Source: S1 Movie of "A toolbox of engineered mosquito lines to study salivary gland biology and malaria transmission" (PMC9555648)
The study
The authors make Anopheles coluzzii mosquito lines with fluorescent salivary glands, and cross one of them (aapp-DsRed, red in the distal-lateral gland lobes) with a line lacking black cuticle pigment, yellow(-)KI, to test whether malaria parasites can be imaged through the cuticle of a living mosquito.

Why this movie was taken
It is part of the live imaging test. Females infected with Plasmodium berghei expressing GFP were filmed about 17 to 21 days after infection, legless, glued to a slide under a supported coverslip that did not squeeze them. The single grey panel is the GFP channel (63x objective), showing three sporozoites close to the salivary gland. The mosquito is presumably yellow(-)-aapp-DsRed; the caption does not repeat the genotype. Strong gland DsRed can also show in the GFP channel; the large bright area at lower right is not identified. Frames are 3 s apart for 3 min. No scale bar or clock is shown.

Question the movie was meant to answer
How do individual sporozoites near the salivary gland behave over a few minutes inside a living mosquito?

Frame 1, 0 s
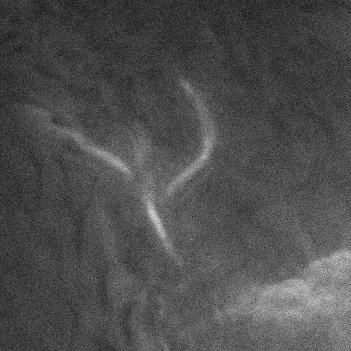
Three Plasmodium berghei sporozoites lie close to a salivary gland in a living mosquito, on or near the last tissue they must cross before transmission. Sporozoites form in oocysts on the midgut wall, burst into the haemolymph and are carried to the gland. There they attach, cross the basal lamina and the secretory cells, and collect in the saliva-filled cavities and ducts. Other work shows that they glide without changing length, as an actin-myosin motor under the membrane pulls surface adhesins such as TRAP rearward, while subpellicular microtubules keep the slender cell curved but flexible. At 17 to 21 days after infection, glands are usually already colonised. The movie asks whether parasites here drift, stay anchored, flex or glide when the gland is left in place.

GFP marks each parasite as a thin, intact cell. One is strongly bowed; the other two are straighter. The bowed cell and the cell farthest from the bright tissue each point an end at the mid-part of the middle cell, whose outer half is almost out of focus. That could mean a shared attachment site, or simply overlap in depth. Signal fades along their lengths, probably because they tilt out of the focal plane, so apparent length is unreliable. The broad bright tissue nearby may be gland DsRed bleeding through, but its identity is uncertain. One frame cannot show whether any sporozoite is moving.

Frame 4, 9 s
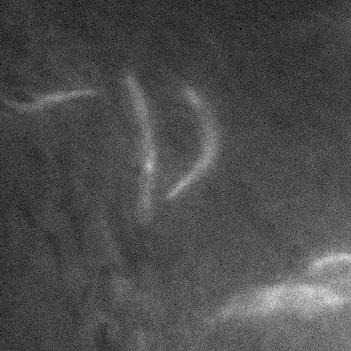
Two of the three sporozoites change position abruptly after about 6 s of near stillness, so none of the movement is slow drift. Between 6 and 9 s the sporozoite farthest from the bright tissue swings its inner end through roughly 45° while its outer end stays nearly in place, as if pivoting on an adhesion there. The middle cell shifts about a third of its length along its axis, away from the bright tissue, and its bend flips to the opposite side. If it is about 10 µm long, that is roughly 1 µm/s, within known gliding speeds. The flip suggests that a naturally curved cell rolled about its long axis as it moved, although flexing could look alike.

The bowed sporozoite keeps its position and curve, and the bright tissue barely shifts, which argues against a jolt to the whole preparation. Motor-driven gliding and flexing are plausible, but the synchrony leaves a local haemolymph pulse or muscle twitch possible. The farthest cell's inner end has left the middle cell, so the convergence seen at 0 s was not a lasting shared attachment.

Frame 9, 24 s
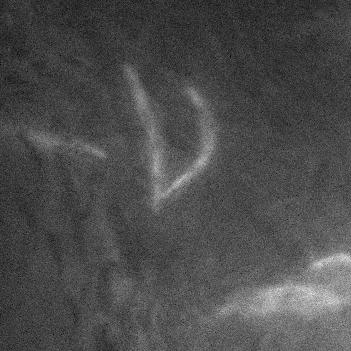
The sporozoite farthest from the bright tissue now shuttles rather than progresses. It withdraws along its long axis by 12 s, its outer end passing beyond the imaged field, and leaves only a faint trace at the edge at 15 s. It returns at 18 s, has almost withdrawn again at 21 s and is back at 24 s, tilted differently. The larger steps carry its inner end by about half a cell length in 3 s (over 1.5 µm/s if it is 10 µm long). Because the whole cell shifts, my earlier reading of a fixed outer-end adhesion is weakened. Other work describes patch gliding, in which sporozoites, typically those from haemolymph, move back and forth over one small adhesion site at peak speeds above those of productive gliding (PMC8557484). That is possible here, but haemolymph pulses tugging a loosely held cell could look the same, and 3 s sampling may miss such beats.

The middle sporozoite stays in place while its neighbour withdraws, then tilts between 15 and 21 s and shifts about a tenth of its length away from the bright tissue by 24 s. The bowed cell holds station, its lower tip reaching slightly outward until it overlaps the middle cell, perhaps only in projection. The three are therefore probably held to different degrees.

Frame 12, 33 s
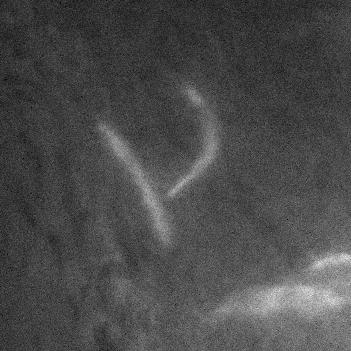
The middle sporozoite now reverses and slides lengthwise toward the bright tissue, slowly and then fast. From 24 to 30 s both ends advance by about a tenth of the cell's length (roughly 0.2 µm/s if it is about 10 µm long). By 33 s it has advanced about another fifth, while its rear end swings about 20° and the cell straightens slightly. Slow sliding along its own axis while its bowed neighbour holds still fits motor-driven gliding, and the late swing could be release of an adhesion near the rear. A local haemolymph current or tissue twitch could still produce the faster step, though the bright tissue does not change with it.

The farthest sporozoite backs away along its axis: about half of it is still in view at 27 s, only a trace at the edge of the imaged field at 30 s, and nothing at 33 s. It has therefore probably slid out of view, before the middle cell's fast step. This timing weakens the idea of one shared pulse moving both. The bowed cell's tip no longer overlaps the middle cell, so that overlap was not a lasting attachment.

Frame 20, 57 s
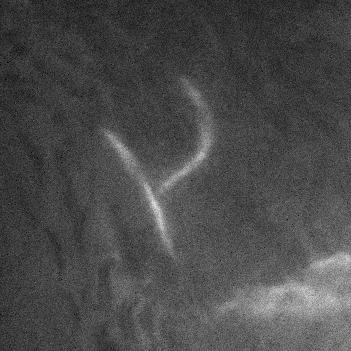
The middle sporozoite has stopped making headway: its slide toward the bright tissue carries it only about another twentieth of its length by 36 s, and it then stays almost still until 48 s. By 51 s it slips back along its axis by about a seventh of its length (roughly 0.5 µm/s if it is 10 µm long), and it recovers this by 57 s, mostly in the last step. Sustained gliding at 1 µm/s would have carried it about two body lengths in this time, so the earlier slide now looks like a short bout, or a passive displacement, rather than the start of productive migration. It is probably held by adhesions or by surrounding tissue.

The bowed sporozoite keeps its curve but shifts slightly, so its lower tip again meets the middle cell in projection. Both cells sharpen and the tissue texture changes at 51 s, the same step as the backward slip, suggesting a shared change in depth rather than more GFP. Tissue movement could therefore have helped cause the slip, but the recovery follows with the tissue almost unchanged.

The third sporozoite does not re-enter the imaged field, so its shuttling has either ended or continues out of view.

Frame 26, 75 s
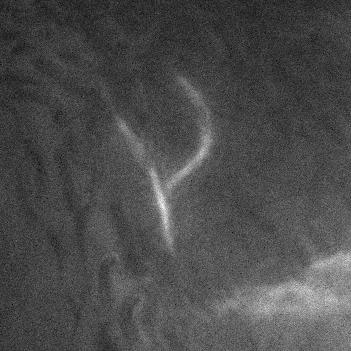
The middle sporozoite now flexes around a held inner part instead of gliding. Its outer end swings slowly away from the bowed cell until 63 s and then nearly holds, while the end nearer the bright tissue retreats by about a tenth of the cell's length through 72 s. Between 72 and 75 s the cell swings back about 20°, past its 57 s orientation, and bends near mid-length as the inner end returns. Other work describes waving, in which a sporozoite attached at one end swings the rest of its body (PMC8557484), and this resembles it. Slow deflection followed by quick recoil fits adhesions on the inner half, with motor force or the stiff microtubule cage loading the cell until an outer contact slips. A haemolymph tug could look the same, but the bowed neighbour keeps its place and curve, so the pull was at least local.

At 75 s the outer half is fainter and meets the bright inner half at a kink. The whole cell has the same length as before, so this is probably one parasite whose outer part has tilted away from focus.

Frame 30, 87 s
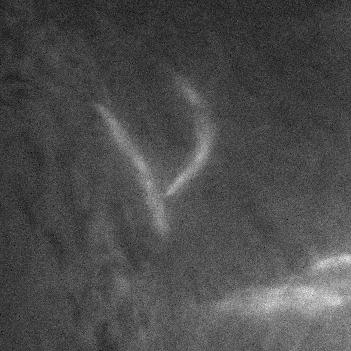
The middle sporozoite is again displaced lengthwise, after a slow rocking phase, so its hold on the surroundings is temporary. From 78 to 84 s it pivots only about 7° near mid-length, its outer end swinging away from the bowed cell. Then both ends retreat from the bright tissue by about an eighth of its length by 87 s (roughly 0.4 µm/s if it is about 10 µm long). The inner end's shift shows that the inner adhesion I proposed at 75 s has slipped or moved. Motor-driven patch gliding could cause this backward step, as could a local haemolymph tug. The bowed cell holds its place and the bright tissue hardly changes during the step, arguing against movement of the whole tissue.

The middle cell's halves now join smoothly, supporting one tilted parasite at 75 s. Its outer half sharpens as its inner half blurs. Nearby tissue also changed focus earlier in this interval, so cell tilt and tissue depth movement are hard to separate.

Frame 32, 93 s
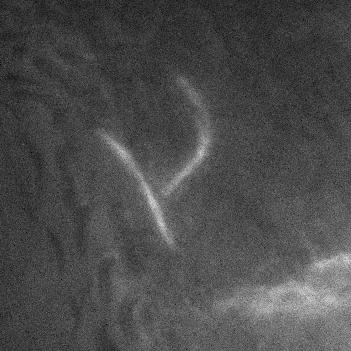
The middle sporozoite undoes its last backward step, sliding lengthwise toward the bright tissue by about a seventh of its length between 87 and 90 s (roughly 0.5 µm/s if it is about 10 µm long). It then stops: by 93 s its inner end has stayed put or slipped back slightly, while its outer end swings about 5° away from the bowed cell. A reversal of nearly equal size along the same track suggests a cell tethered within a short range. Patch gliding over a small adhesion would do this, but so would a haemolymph pulse or muscle twitch pushing a loosely held cell and letting it spring back.

The bowed sporozoite stays in place, its bend looking slightly tighter. The middle cell's inner half sharpens as the surrounding tissue changes texture, so a shared depth change probably contributes to both appearances. It cannot easily explain the axial slide, since the neighbour did not follow.

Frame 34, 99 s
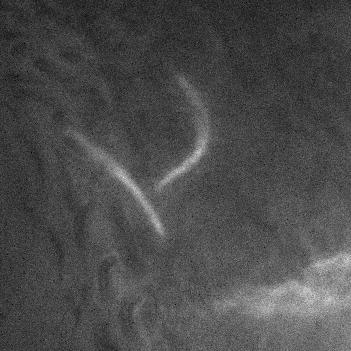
The middle sporozoite repeats its earlier sequence of outward swing, then backward step, which favours a recurring cycle of holding and slipping over random drift. By 96 s its outer end swings another 7° or so away from the bowed cell while the inner end stays nearly in place, as if still anchored there. By 99 s both ends have retreated from the bright tissue, by about a tenth of the cell's length (roughly 0.3 to 0.4 µm/s if it is about 10 µm long). Motor force loading and then breaking an inner adhesion could do this, as in patch gliding.

The bowed sporozoite complicates that reading: between 96 and 99 s its lower tip shifts slightly the same way and its lower arm bends, while its upper half stays put. It could be flexing by itself, but the shared timing and direction suggest that a local haemolymph pull or contact between the cells moves both. This weakens my earlier use of this neighbour as a stationary reference, although the surrounding tissue barely moves.

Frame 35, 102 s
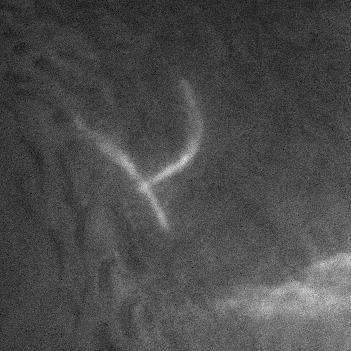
The two sporozoites now move toward each other, and the middle cell's part in this is mostly sideways, which gliding cannot easily explain because the motor drives a sporozoite along its own axis. Between 99 and 102 s both its ends shift toward the bowed cell, by roughly 6 to 8% of its length, while it rotates only a few degrees. The bowed cell's lower arm swings the opposite way, its tip travelling about a tenth of the cell's length until it meets the middle cell, while its upper tip moves little.

A single uniform haemolymph current would not push them in opposite directions. The bowed cell probably flexes about a more firmly held upper part, while the middle cell is tugged or nudged sideways by fluid, tissue or its neighbour. The extra brightness where they cross may only be overlapping GFP, so true contact is unproven. This step also breaks the swing-and-retreat pattern, weakening the recurring cycle I proposed at 99 s.

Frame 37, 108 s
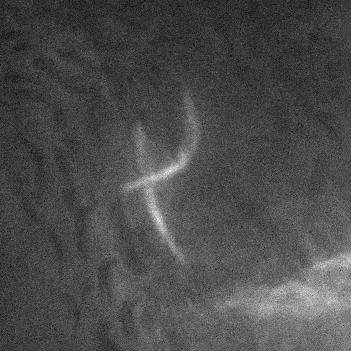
Both sporozoites now slide along their own axes, which fits motor-driven gliding better than the sideways step at 102 s. By 105 s the bowed cell follows its own arc: its lower tip crosses beyond the middle cell while its upper tip draws in behind. It then stops, having moved roughly a tenth of its length. My view that its upper part was firmly held now looks wrong, and the crossing shows that its tip was not fixed to its neighbour.

The middle sporozoite slides about a tenth of its length toward the bright tissue by 105 s, then about another fifth at its inner end by 108 s (roughly 0.6 µm/s if it is 10 µm long). Meanwhile its outer half swings about 40° toward the bowed cell, and its bend flips back to the side it had before 9 s. The cell now lies almost exactly where it lay at 0 s, which suggests a short tether with preferred resting poses rather than free drift. Rolling of a naturally curved cell after an outer adhesion released could explain the flip; so could flexing by a local tug. The bowed cell and bright tissue stay nearly still during that step, arguing against a shared pulse.

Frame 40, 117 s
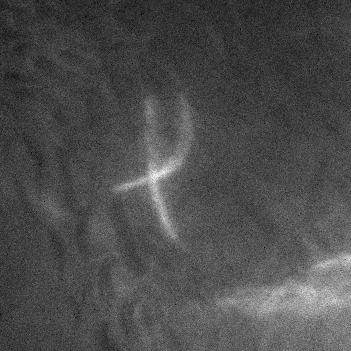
The middle sporozoite loses most of its forward slide in one quick step, then is held again, so it still shuttles within a short range instead of advancing toward the bright tissue. Between 108 and 111 s both its ends retreat by about a fifth of its length (roughly 0.7 µm/s if it is 10 µm long). By 117 s its inner end has recovered only a little. Patch gliding could produce this stop-and-reverse pattern. However, nearby tissue texture changes in the same step, and a faint patch appears beside the two cells, on the side where the third had been, so a shift in depth accompanied the slide. A twitch or fluid pulse is an equally plausible cause.

The bowed sporozoite hardly moves during that retreat, so the middle cell passes across it without dragging it. This argues against firm adhesion where they cross; they may lie at different depths. Only between 114 and 117 s does the bowed cell's lower tip advance, by about 7% of its length, as its bend follows. This probably is a short slide along its own arc, made while its neighbour holds nearly still.

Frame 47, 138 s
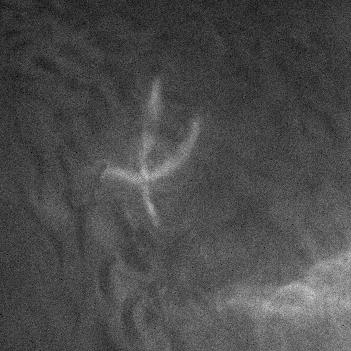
The bowed sporozoite now makes its most persistent one-way movement so far, sliding slowly along its own curve. From 123 to 138 s its lower tip leads beyond the middle cell and curls round, while the upper tip follows the same arc. Each end travels roughly a sixth of the cell's length (about 0.1 µm/s if it is 10 µm long). On flat surfaces, curved sporozoites glide in circles, so slow, motor-driven gliding against strong adhesion or confinement is a good fit, though passive turning remains possible.

The middle sporozoite instead steps toward the bright tissue by about a seventh of its length between 123 and 126 s and holds, its inner end almost where it lay at 0 and 108 s. It then snaps back about a third of its length between 135 and 138 s (roughly 1 µm/s), swinging about 15° but keeping its bend. Both ends move together, so this is sliding, not focus loss. Adhesions forming slowly and then being crossed quickly, as described for gliding sporozoites (PMC12583564), would explain hold and snap. The bright tissue changes focus slightly in the same step, so a twitch is possible. The bowed cell's slide continues regardless, further weakening the idea that the two are firmly attached.

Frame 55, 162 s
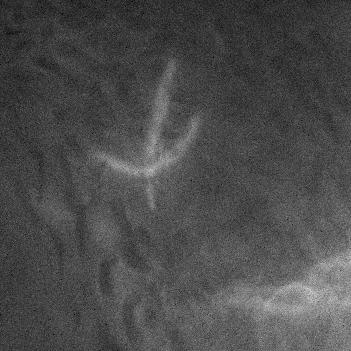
The middle sporozoite keeps shuttling about a tether and makes no net advance toward the bright tissue. It is nearly still until 147 s, then by 150 s steps away from that tissue by about a tenth of its length (roughly 0.3 µm/s if it is 10 µm long), its outer end swinging toward the bowed cell's upper tip. It recovers much of the step by 153 s, pauses, then repeats it by 162 s, while the swing persists. Repeated short reversals fit patch gliding on a small adhesion. At the last step, however, the bowed cell's upper tip shifts slightly the same way and the tissue changes focus, so a gland or muscle twitch probably contributes.

The bowed sporozoite's slow slide has stalled: its upper tip no longer draws in, so the circular glide I suggested at 138 s was at most a short bout. Its other arm looks longer and more raised from 153 s, but sporozoites do not stretch, so a faint, out-of-focus end has probably tilted into view. Part of the earlier tip advance may have been tilt too.

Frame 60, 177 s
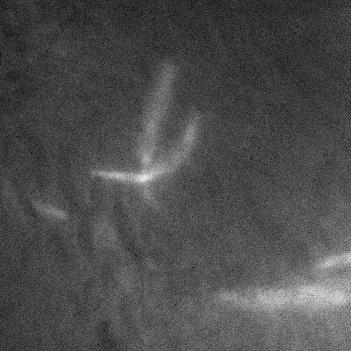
The bowed sporozoite now flexes or rolls in place instead of gliding. From 168 to 177 s, mostly after 171 s, its lower arm swings about 17° away from the middle cell's outer half, carrying the tip about a seventh of the cell's length sideways, while its upper tip hardly moves. Motor force acts along the cell axis, so pivoting about a more firmly held upper half, or rolling of the stiff, naturally curved cell, explains this better. The swinging arm sharpens as the upper arm and middle cell blur. The bright tissue changes its outline more than at any other time in the movie, so tissue movement in depth probably contributes, and could even drive the swing.

The middle sporozoite looks wavy at 168 s and then straightens, while its inner end dims and appears to draw back only slightly, so its shuttling pauses even though the tissue moves strongly. The faint patch that appeared at 111 s sharpens in the same place into a streak about a quarter of a sporozoite long. It could be part of another parasite, even the missing third, but it has not moved and its identity is unproven. After nearly 3 min the two visible parasites remain flexible and locally held, with no clear entry into tissue.

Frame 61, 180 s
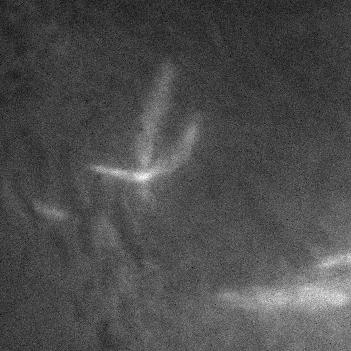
The bowed sporozoite partly reverses its last swing, so it is still flexing or rolling about a held upper part. Its lower arm turns back about 4° toward the middle cell's outer half, carrying the tip about 3% of the cell's length, while its upper tip and bend stay nearly in place. Elastic recoil of the microtubule-stiffened cell could do this, as could motor force or a local fluid tug. The bright tissue barely changes now, so this step is harder to blame on the large tissue movement I suggested at 177 s.

The middle sporozoite makes no clear slide, and the unidentified streak stays put, leaving open whether it is a parasite.

Over 3 min, the two parasites that stayed visible behaved as locally held cells that shuttled, swung and slid briefly, without sustained migration or visible gland entry. Patch gliding and waving probably explain some of these movements. Many of the middle cell's largest steps came with the bright tissue almost unchanged, which favours a local cause, but motor force cannot be fully separated from local fluid flow.

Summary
*Plasmodium berghei* sporozoites reach the salivary gland through the haemolymph, and other work shows they move by an actin-myosin motor pulling on surface adhesins. Here, three GFP-expressing parasites lie near bright tissue that may be gland.

The farthest sporozoite swings, shuttles and backs out of the imaged field by 33 s. The middle one makes short slides in both directions (6–9 s, 24–33 s, 48–57 s, 84–90 s, 102–111 s, 123–138 s). Its inner end never goes clearly beyond where it started and returns to that limit at 108 s and 126–135 s, so it is probably tethered. The bowed one holds station until about 96 s. It then follows its own arc in bouts (102–105 s, 114–117 s, 123–138 s), crossing its neighbour, and later flexes or rolls (168–180 s).

Patch gliding, waving and slow gliding probably explain many steps. The sideways step at 102 s and steps that coincide with tissue refocusing (51, 90, 111 s) leave room for fluid or tissue motion. However, large steps at 9, 33, 87 and 108 s came with the tissue almost unchanged, and the largest tissue changes (3–6 s, 168–174 s) came with no clear slide.

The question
The movie answers this partly. Individual sporozoites inside a living mosquito can be followed for 3 min, and they behave differently: one leaves early, one shuttles, and one stays put before sliding and flexing. Frames at 0, 57, 99, 117 and 180 s show these differences, and the bowed cell's crossing at 117 s shows that the neighbours move independently. No sporozoite glides persistently or visibly enters tissue.

The movie does not establish how much movement is active, because local fluid flow, depth changes, unidentified tissue and 3 s sampling hide the cause. The speeds assume a 10 µm cell; at the median length of 12.4 µm reported for *P. berghei* (PMC6669926) they would be about a quarter higher. Three parasites in one mosquito cannot show what is typical.

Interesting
1. The middle sporozoite steps forward, holds at its forward limit for about 9 s and then snaps back a third of its length (123–138 s). The motor may load an adhesion until it breaks, but the tissue refocused slightly at the snap. A similar refocusing at 141 s moved nothing, which weakens a twitch as the cause. Confidence is moderate for the pattern and low for the cause. Faster imaging with a gland-surface marker, with and without blocking parasite actin, would separate slip from twitch. TRAP-deficient parasites would not, because they still patch-glide (PMC8557484).

2. The middle sporozoite's bend flips twice, between 6 and 9 s and back between 105 and 108 s, each time within one frame interval and together with a slide. A stiff, curved cell may have rolled over after releasing an adhesion, though flexing or tilt could look alike. Confidence is high for the reversals and low for their cause. Rapid 3D imaging with a marker for the apical end would distinguish them.

3. The bowed sporozoite's net movement is led by one tip, along its curve, without dragging the cell it crosses. This suggests polarised gliding with the leading tip apical, and no firm attachment between the cells. Confidence is moderate for the path and low for polarity, since tilt exaggerates tip advance. An apical marker and depth-resolved imaging would test both.

